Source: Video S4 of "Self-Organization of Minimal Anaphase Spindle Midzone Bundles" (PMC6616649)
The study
The authors mix purified proteins, with no cells present, and film what dynamic microtubules do in solution with human PRC1, a microtubule crosslinker, and human KIF4A, a plus-end-directed kinesin-4 motor. Both proteins are found in the central anaphase spindle.

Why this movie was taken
It is part of a series varying the concentration of one protein. Two samples are shown side by side, both with 10 nM PRC1-Alexa546 (green) and 12.5 µM Alexa647-labelled pig brain tubulin (red). KIF4A-mBFP (blue) is 5 nM in one and 50 nM in the other. The panels carry no concentration label; from the caption order and the bluer background on the right, left is 5 nM and right is 50 nM. Triple-colour TIRF microscopy at 30°C; microtubules are not attached to the glass but are kept near it by methyl cellulose. The clock gives minutes after nucleation was started by a temperature shift, and runs from 0 to 37 min. Scale bars 10 µm.

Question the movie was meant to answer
Does the KIF4A concentration affect how the microtubules become arranged and where PRC1 and KIF4A are found on them over time?

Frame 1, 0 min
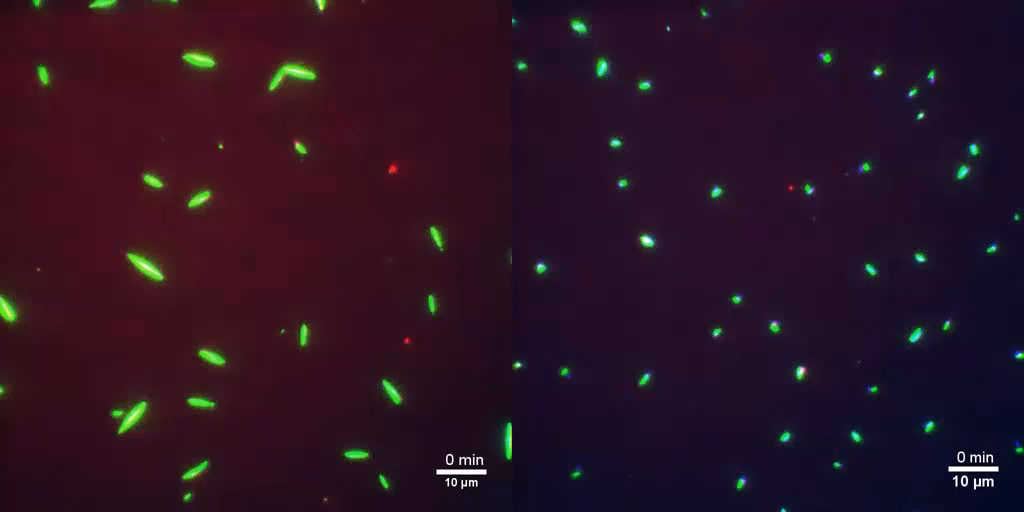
The system is a stripped-down central spindle. Tubulin nucleates and grows into dynamic microtubules, and PRC1 dimers crosslink them, with a known preference for antiparallel overlaps (PMC6200392). KIF4A, recruited largely through PRC1, walks to plus ends, where it slows or stops growth; in other assays, it also slides antiparallel microtubules apart. Crosslinking tends to hold filaments together, while the motor limits their length and shifts them, so changing KIF4A tenfold tests how that balance sets bundle architecture and protein placement.

Microtubules have evidently already nucleated and bundled, so the clock's zero is not a filament-free start. With 5 nM KIF4A, PRC1 coats tapered bundles of roughly 3–8 µm from end to end, and no PRC1-free microtubule arms project from them. The taper suggests that more filaments overlap at the middle than at the tips. Two bundles meet end to end at an angle.

With 50 nM KIF4A, the assemblies are only about 1–2.5 µm long. KIF4A signal overlaps PRC1 or sits beside it, but small assemblies move between the colour exposures, so an offset does not show that the motor has gathered at one end. Early growth suppression probably explains the short length, though different nucleation could contribute. Filament polarity cannot be read here, and the isolated tubulin-only specks are probably aggregates.

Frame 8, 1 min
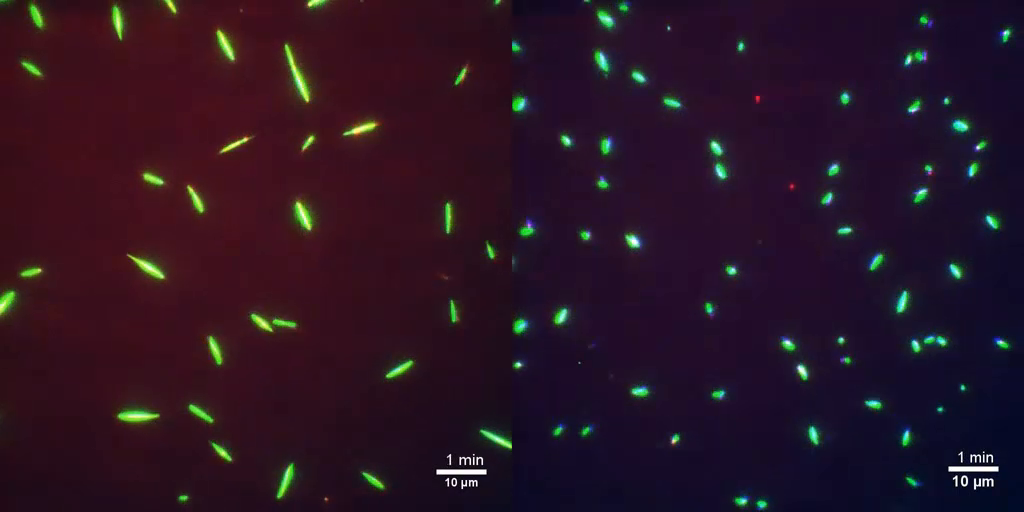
With 5 nM KIF4A, bundles are joining through PRC1 crosslinking while tubulin adds to the filaments. The two bundles that met at an angle swing into line and become one straight bundle about 13 µm long, roughly their summed length, so joining rather than growth explains most of it. Side-by-side crosslinking of the touching tips would favour this, with thermal motion probably supplying the swing. Tubulin signal rises relative to PRC1 in most bundles, as expected from continued polymerisation. A newly arrived thin bundle appears to lengthen from about 2 to 7–8 µm within 40 s, gaining about 3 µm in a single 9 s frame; that is too fast for polymerisation, so it is probably tilting down toward the glass.

With 50 nM KIF4A, more assemblies reach the surface and some lengthen to about 4 µm, so growth is restrained but not abolished. KIF4A now overlaps PRC1 along the core of several longer ones, consistent with recruitment into overlaps.

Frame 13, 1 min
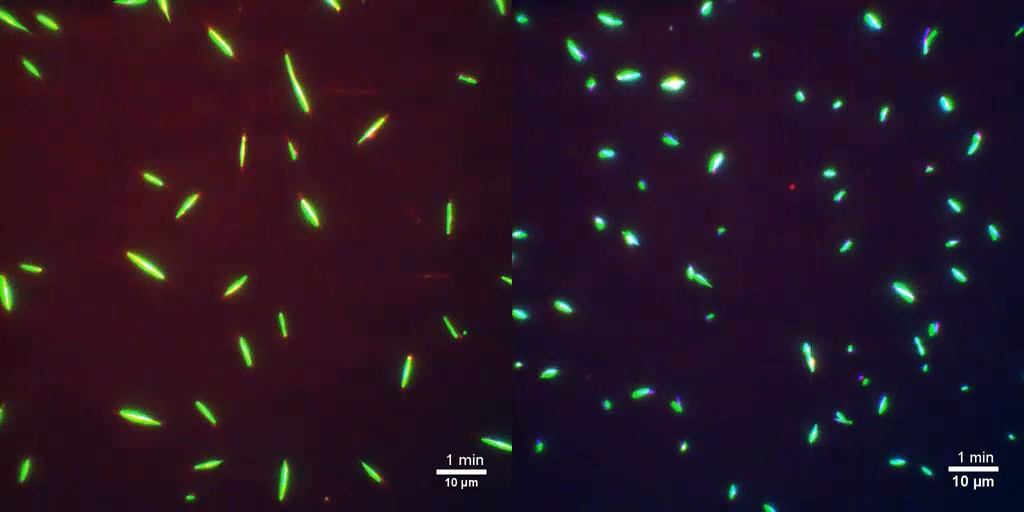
With 50 nM KIF4A, short bundles keep coalescing, so assemblies now get larger partly by merging. Two neighbours meet at a bend, then straighten into one thicker bundle about 4–5 µm long with strong PRC1 and KIF4A signal. This is less than their summed length, so filaments probably zipper side by side. PRC1 crosslinking could drive this, with KIF4A sliding perhaps helping. Another side-by-side pair also becomes one, and a third joined pair is still partly end to end. A tubulin-rich assembly nearby brightens, through merging, growth or closer approach to the glass.

With 5 nM KIF4A, the 12–13 µm bundle holds its length and two close neighbours drift apart without joining, so proximity alone does not ensure capture. One bundle carries a tubulin-rich, PRC1-poor tip that turns with it, perhaps a filament growing beyond the overlap. Faint, thin tubulin-only filaments, probably single microtubules, lack visible PRC1, consistent with its known preference for overlaps.

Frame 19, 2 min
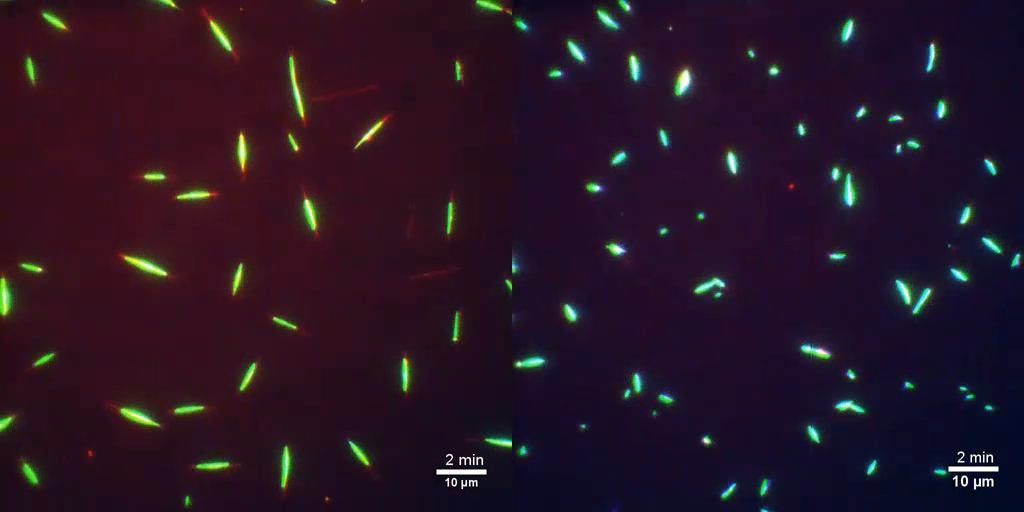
With 5 nM KIF4A, microtubules are now outgrowing their crosslinked overlaps. Short tubulin-rich, PRC1-poor tips emerge at both ends of several bundles while the PRC1 cores lengthen little. This strengthens the earlier idea that filaments extend past the overlap. Tips at both ends suggest plus ends facing outward from an antiparallel core, though polarity is not marked. Two faint single filaments lengthen by roughly 3 µm each and still lack visible PRC1, so polymerisation is vigorous and the motor is probably too sparse to stop many plus ends.

With 50 nM KIF4A, no comparable tips appear. PRC1 and KIF4A overlap along nearly the whole of most larger assemblies, as expected if the motor halts plus ends near the overlap edge. Growth still comes largely from merging: two short neighbours meet as a V, then quickly straighten into a rod about 5 µm long. Another joined pair stays bent throughout, so capture does not guarantee alignment; its crosslinks may hold an unfavourable geometry.

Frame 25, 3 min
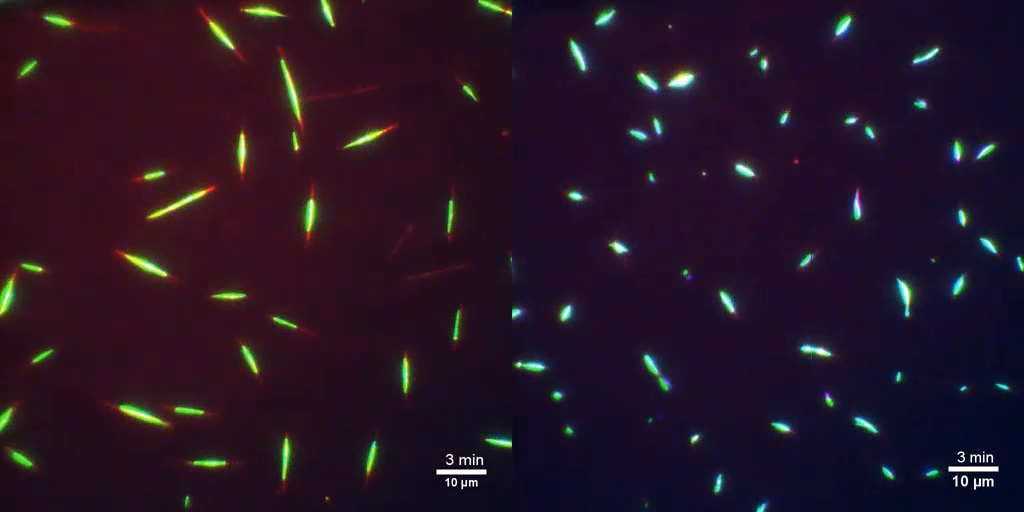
With 50 nM KIF4A, crosslinking is zipping captured bundles together over tens of seconds. In one bent assembly, the short arm folds back along its longer partner until both form a single rod about 5 µm long, close to the longer partner's length. PRC1 binding would favour this gain in overlap, with KIF4A sliding possibly assisting. The pair that had stayed bent also straightens, so its geometry was a slow intermediate, not a trapped state as I suggested. The open V becomes one tapered bundle about 7 µm long, while another pair meets end to end and keeps a narrow junction. PRC1 and KIF4A still cover most of each bundle.

With 5 nM KIF4A, tubulin-rich, PRC1-poor tips lengthen at both ends of several bundles while their PRC1 cores change little, so outgrowth continues. One bundle abruptly doubles to about 14 µm, too fast for polymerisation; a partner probably arrived from solution and joined end to end.

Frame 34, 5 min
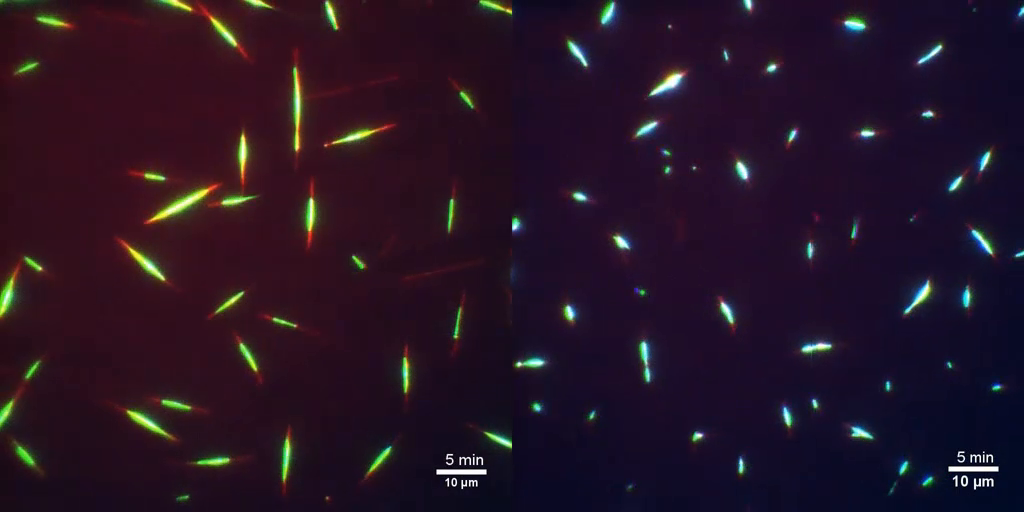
With 50 nM KIF4A, crosslinking keeps turning short bundles into fewer, larger ones. Several close pairs become single bundles, and two neighbours that meet end to end lose their narrow junction within about a minute, forming a smooth rod roughly 7 µm long. PRC1 probably gains binding sites as overlaps deepen, with motor sliding possibly helping. Another joined pair straightens but keeps its narrow junction, so alignment can precede thorough intermixing of filaments.

Faint, short tubulin tips now project from several of these bundles, so the tip-free state I described at 2 min was not permanent. Slow growth past the PRC1/KIF4A-rich core would explain them, as would KIF4A sliding filaments outward; these frames cannot separate the two.

With 5 nM KIF4A, the longest bundle captures a short neighbour at its end, extending its PRC1-coated core to about 17 µm with a thinner junction. PRC1-poor tips lengthen modestly, while one apparently single filament grows about 4–5 µm without visible PRC1, so polymerisation remains vigorous outside overlaps.

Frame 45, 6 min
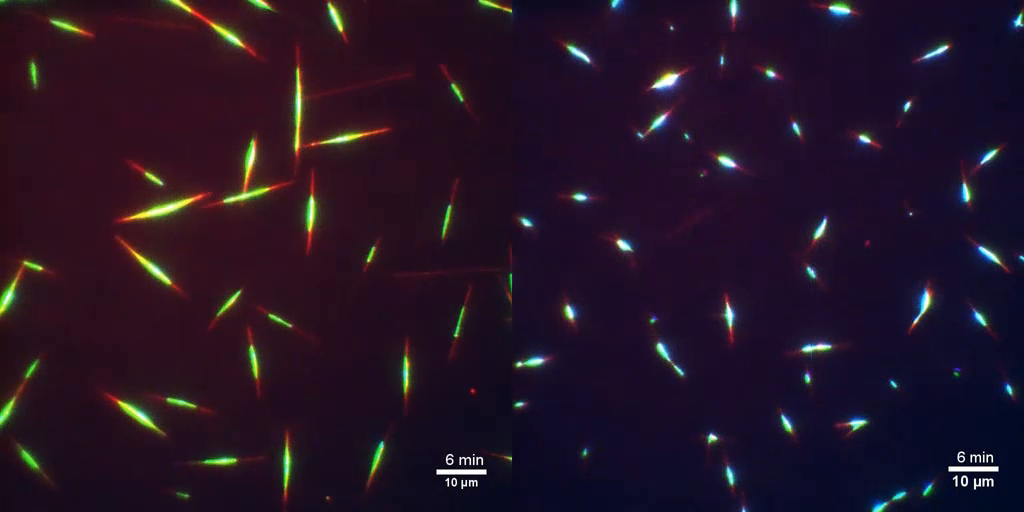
With 50 nM KIF4A, bundles begin to resolve into a core and arms rather than mainly merge. Tubulin-rich tips are now clear on many bundles, often at both ends; the typical isolated bundle lengthens from about 7.5 to 8.5 µm while its PRC1 core shortens slightly, from about 4.6 to 4 µm. KIF4A sliding antiparallel filaments apart would do both, but growth could supply the tips and crosslinker redistribution could shrink the core. One large bundle compacts differently: its core shortens from about 8 to 6 µm without the bundle getting longer, as its narrow PRC1-coated tail draws in or unloads. Outward sliding alone would have lengthened it. A tapered bundle likewise loses PRC1 and KIF4A from its narrow arm, leaving mostly tubulin there. The previously straightened pair still keeps its narrow junction.

With 5 nM KIF4A, growth beyond overlaps continues: one apparently single filament gains roughly 5 µm without visible PRC1. One bundle suddenly lengthens from about 10 to 17 µm, too fast for polymerisation; an arriving partner probably joined it. Elsewhere, lengthened tips touch neighbouring bundles without aligning them, perhaps because too little crosslinker has engaged at the contacts.

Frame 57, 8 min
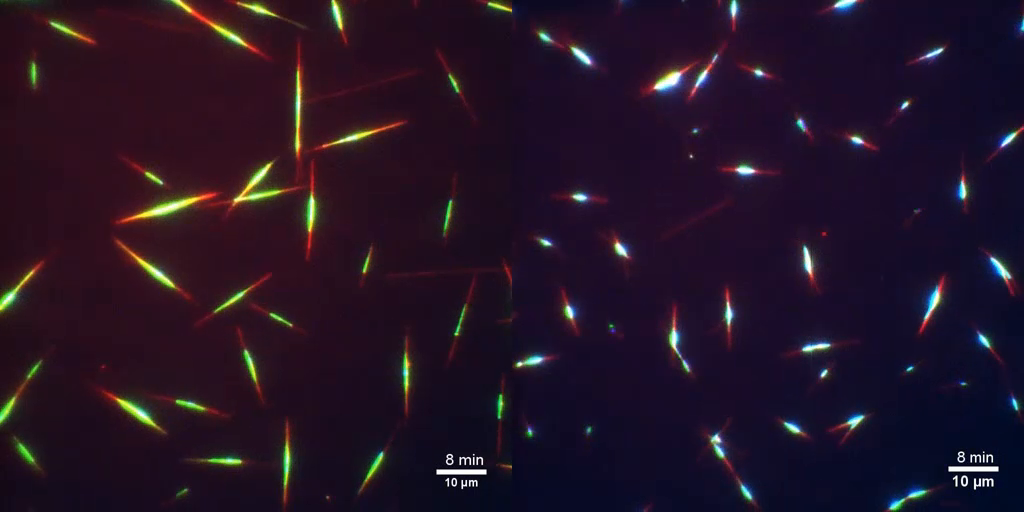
With 50 nM KIF4A, microtubules are resolving into compact overlaps flanked by long arms. One bundle that had a clear tip on one side gains a second, reaching about 12 µm end to end while its PRC1/KIF4A core stays near 4–5 µm. Arm growth alone could do this, but so could outward sliding balanced by plus-end growth inside the overlap, so the two cannot be separated here.

An apparently single filament in the same sample lengthens from roughly 10 to 16 µm with no visible PRC1 or KIF4A. Free plus ends evidently still grow vigorously, suggesting that PRC1 concentrates the motor's activity on bundles. Merging continues: two neighbours touch and become one tapered bundle within about half a minute, and an arriving bundle attaches at a bend to another.

With 5 nM KIF4A, PRC1-poor tips lengthen modestly. The motor is now concentrated in narrow patches inside much longer PRC1 cores: in one isolated bundle, a patch of about 1.5 µm sits near the middle of a PRC1 core about 7 µm long. KIF4A has therefore focused without PRC1 following, perhaps because too few motors are present to compact the overlap. A short bundle zips into its longer neighbour, and another suddenly extends from 10 to about 18 µm, probably by capturing a partner.

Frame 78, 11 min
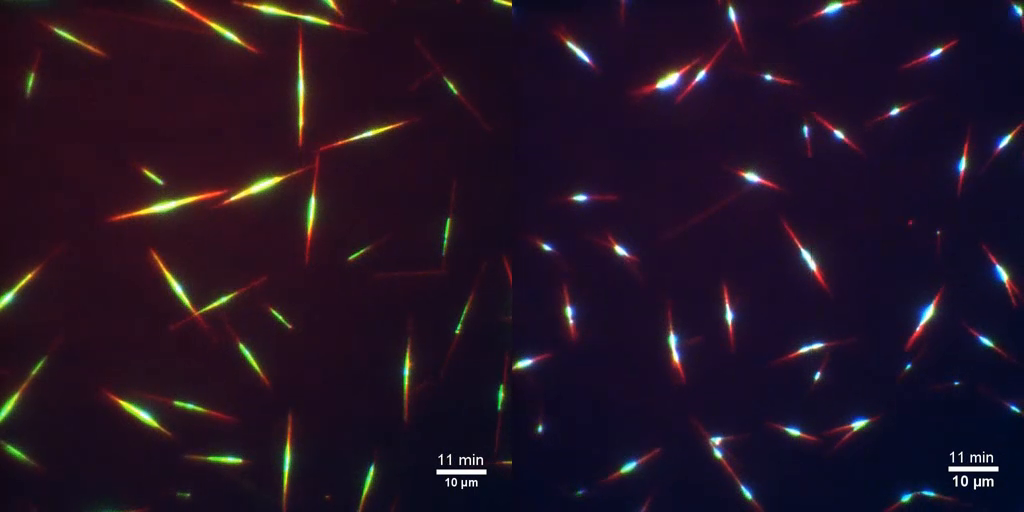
With 50 nM KIF4A, arms keep lengthening around compact PRC1/KIF4A cores. One bundle extends from about 11 to 14 µm over two and a half minutes while its core stays near 7 µm, so most of the gain is in its arms; sliding and plus-end growth remain inseparable. One of its arms then gains about 4 µm within a single 9 s frame, too fast for either process; a tilted part probably settled near the glass or another filament attached. Merging continues: a narrow-junction partner is absorbed into one straight bundle, and two close bundles join. A PRC1-free filament now reaches a bundle's edge but stays at an angle, so contact alone does not ensure zippering.

With 5 nM KIF4A, a V-shaped pair holds for over a minute, then closes abruptly into one tapered bundle, perhaps once enough PRC1 bridges formed along facing filaments. Another crossing stays unaligned. One apparently single filament loses about 10 µm within roughly a minute, probably by catastrophe, then barely shortens further where its end meets a bundle arm; rescue or stabilisation there is possible. Another nearly disappears, though drift from the surface could explain that. Growth outside overlaps is therefore vigorous but not continuous.

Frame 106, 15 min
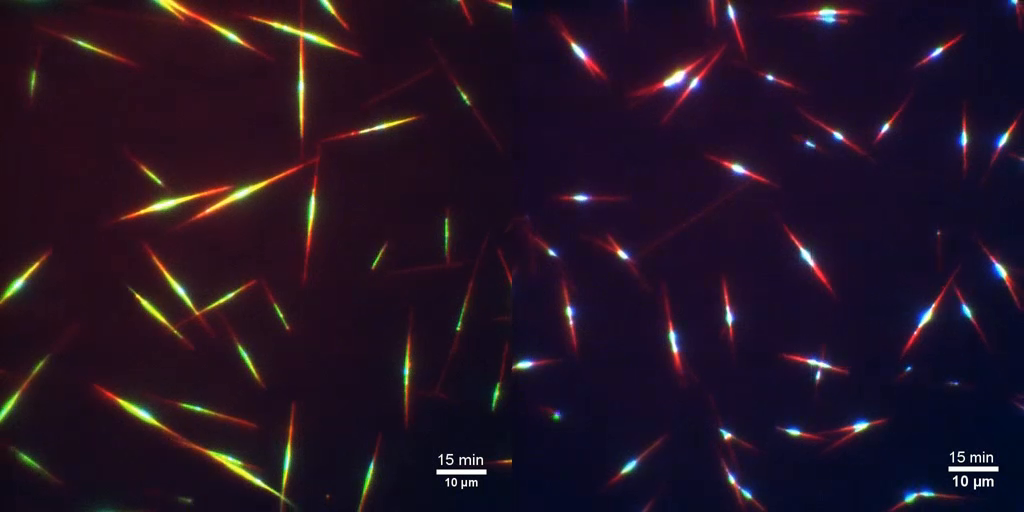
With 5 nM KIF4A, bundles are linking into a network-like chain faster than they compact. A partner abruptly appears at the end of one bundle, forming a roughly 45 µm chain, which then crosses a short neighbour for about two minutes before that neighbour swings in and aligns. PRC1 bridges probably accumulated slowly at the crossing. The older crossing still stays unaligned. A thin, PRC1-poor arm holds until about 14 min, then shrinks within a minute towards its PRC1-coated overlap, consistent with catastrophe outside the overlap.

With 50 nM KIF4A, arms lengthen while overlaps stay compact. One bundle extends steadily from about 11 to 16 µm while its PRC1/KIF4A core keeps its length at about 5.5 µm. Arm growth would do this without sliding, as would sliding balanced by growth inside the overlap. Another bundle gains about 4 µm of arm in a single frame, so that arm probably attached or settled rather than grew. A partner docks with its core beside a neighbour's core, and another pair touches but remains crossed. The PRC1-free filament grows about 9 µm, now spanning two bundles without pulling them into line.

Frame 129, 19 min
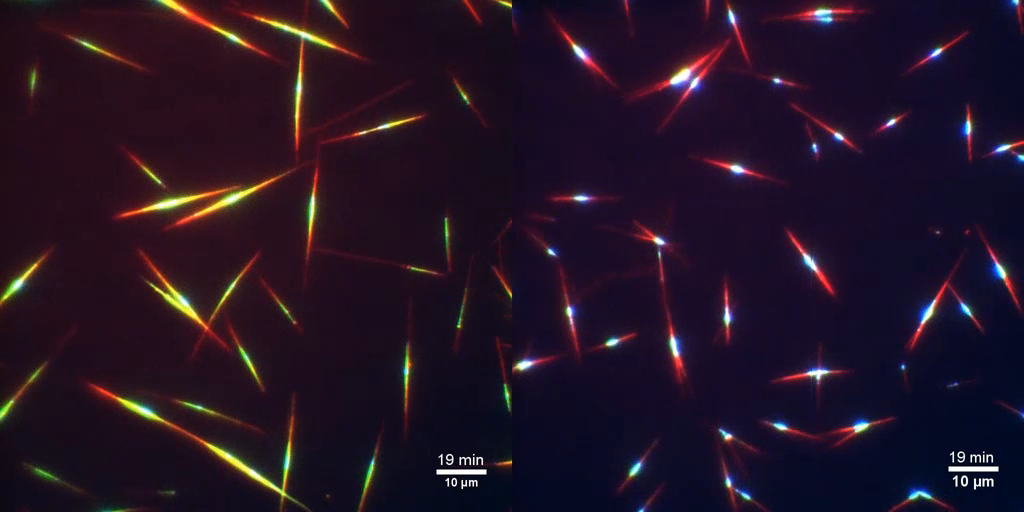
At 5 nM KIF4A, crosslinked overlaps persist while thin arms outside them prove unstable. Two slender bundles lose several micrometres of PRC1-poor arm but keep their PRC1 cores, probably through depolymerisation, suggesting that overlap protects microtubules. Zippering varies in speed: the chain quickly absorbs its newly aligned neighbour, whereas two bundles that touch at about 16 min still form a narrow fork three minutes later. The third bundle crossing them pivots without aligning. A short bundle first meets the end of a PRC1-free filament, then lies along it within a minute, with PRC1 confined to one part. Relative sliding or reorientation could explain the new arrangement.

At 50 nM, PRC1 and KIF4A stay compact. Two bundles lengthen by about 4–5 µm, mainly through their arms, but others barely change or shorten, so extension is no longer uniform. The filament linking two bundles loses that connection by 19 min, and one partner now touches a neighbour's arm. Contacts can therefore break, perhaps where few crosslinkers engage.

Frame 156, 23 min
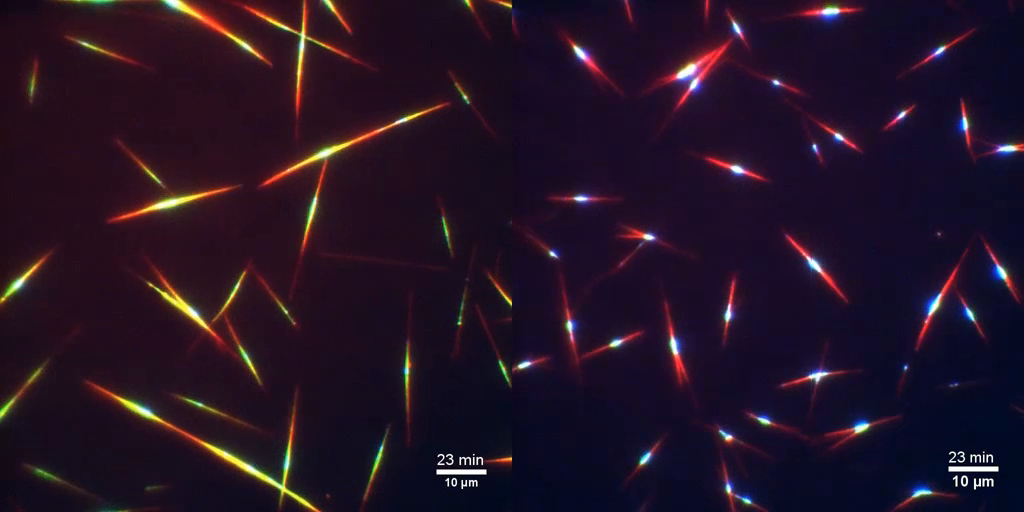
At 5 nM KIF4A, crosslinking at a new contact outcompetes an older, open pairing. One bundle of a second, longer-standing fork meets the end of a facing bundle at about 21 min, abruptly leaves its neighbour and joins the new partner in a chain roughly 42 µm long. Their bright cores first close from about 36 to 22 µm apart within half a minute, then creep to about 17 µm. Zippering that deepens the overlap would explain this; outward sliding would not. The narrow fork that formed at about 16 min stays open meanwhile. A PRC1-free filament alongside disappears, by shrinkage or incorporation. The short bundle lying along another PRC1-free filament also goes, leaving that filament bare, as expected if PRC1 had marked only their overlap.

At 50 nM, one side-by-side pair becomes a single bundle with one PRC1/KIF4A core, so neighbouring overlaps can still come into register. A weakly attached arm releases its neighbour, swings to another bundle, then loses that link too. Most other bundles barely lengthen, and their cores remain compact, suggesting that the arrangement is approaching a steady state.

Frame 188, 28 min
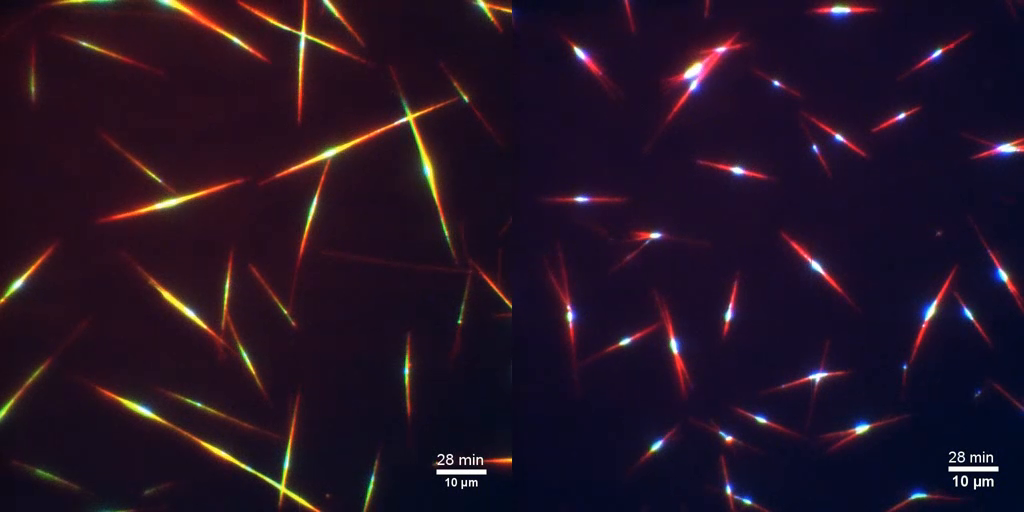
At 50 nM KIF4A, separate overlaps are being gathered into shared, aster-like centres. Two bundles linked through an arm keep their PRC1/KIF4A cores about 15 µm apart until 26 min. The cores then close to about 8 µm within a minute and abut by 28 min, with their arms splayed as a V. One possible mechanism is that KIF4A in one core walks along the other bundle's arm toward plus ends in its core, leaving minus ends outward, which argues against extending my 2 min idea of outward plus ends to these arms. But the approach, roughly 9 µm/min, is faster than sliding of isolated antiparallel pairs by PRC1 and Kif4A in another assay, about 3 µm/min (PMC6200392), so PRC1-driven zippering may do much of the work. Elsewhere, two more bundles swing in and join neighbours, so my steady-state reading was premature.

At 5 nM, linking still dominates. An open fork zips shut by 26 min. A bundle about 40 µm long arrives across a chain without aligning, and a slender bundle in its path disappears, probably incorporated. Another bundle loses roughly 5 µm of faint arm but keeps its PRC1 core, consistent with unstable arms outside a protected overlap.

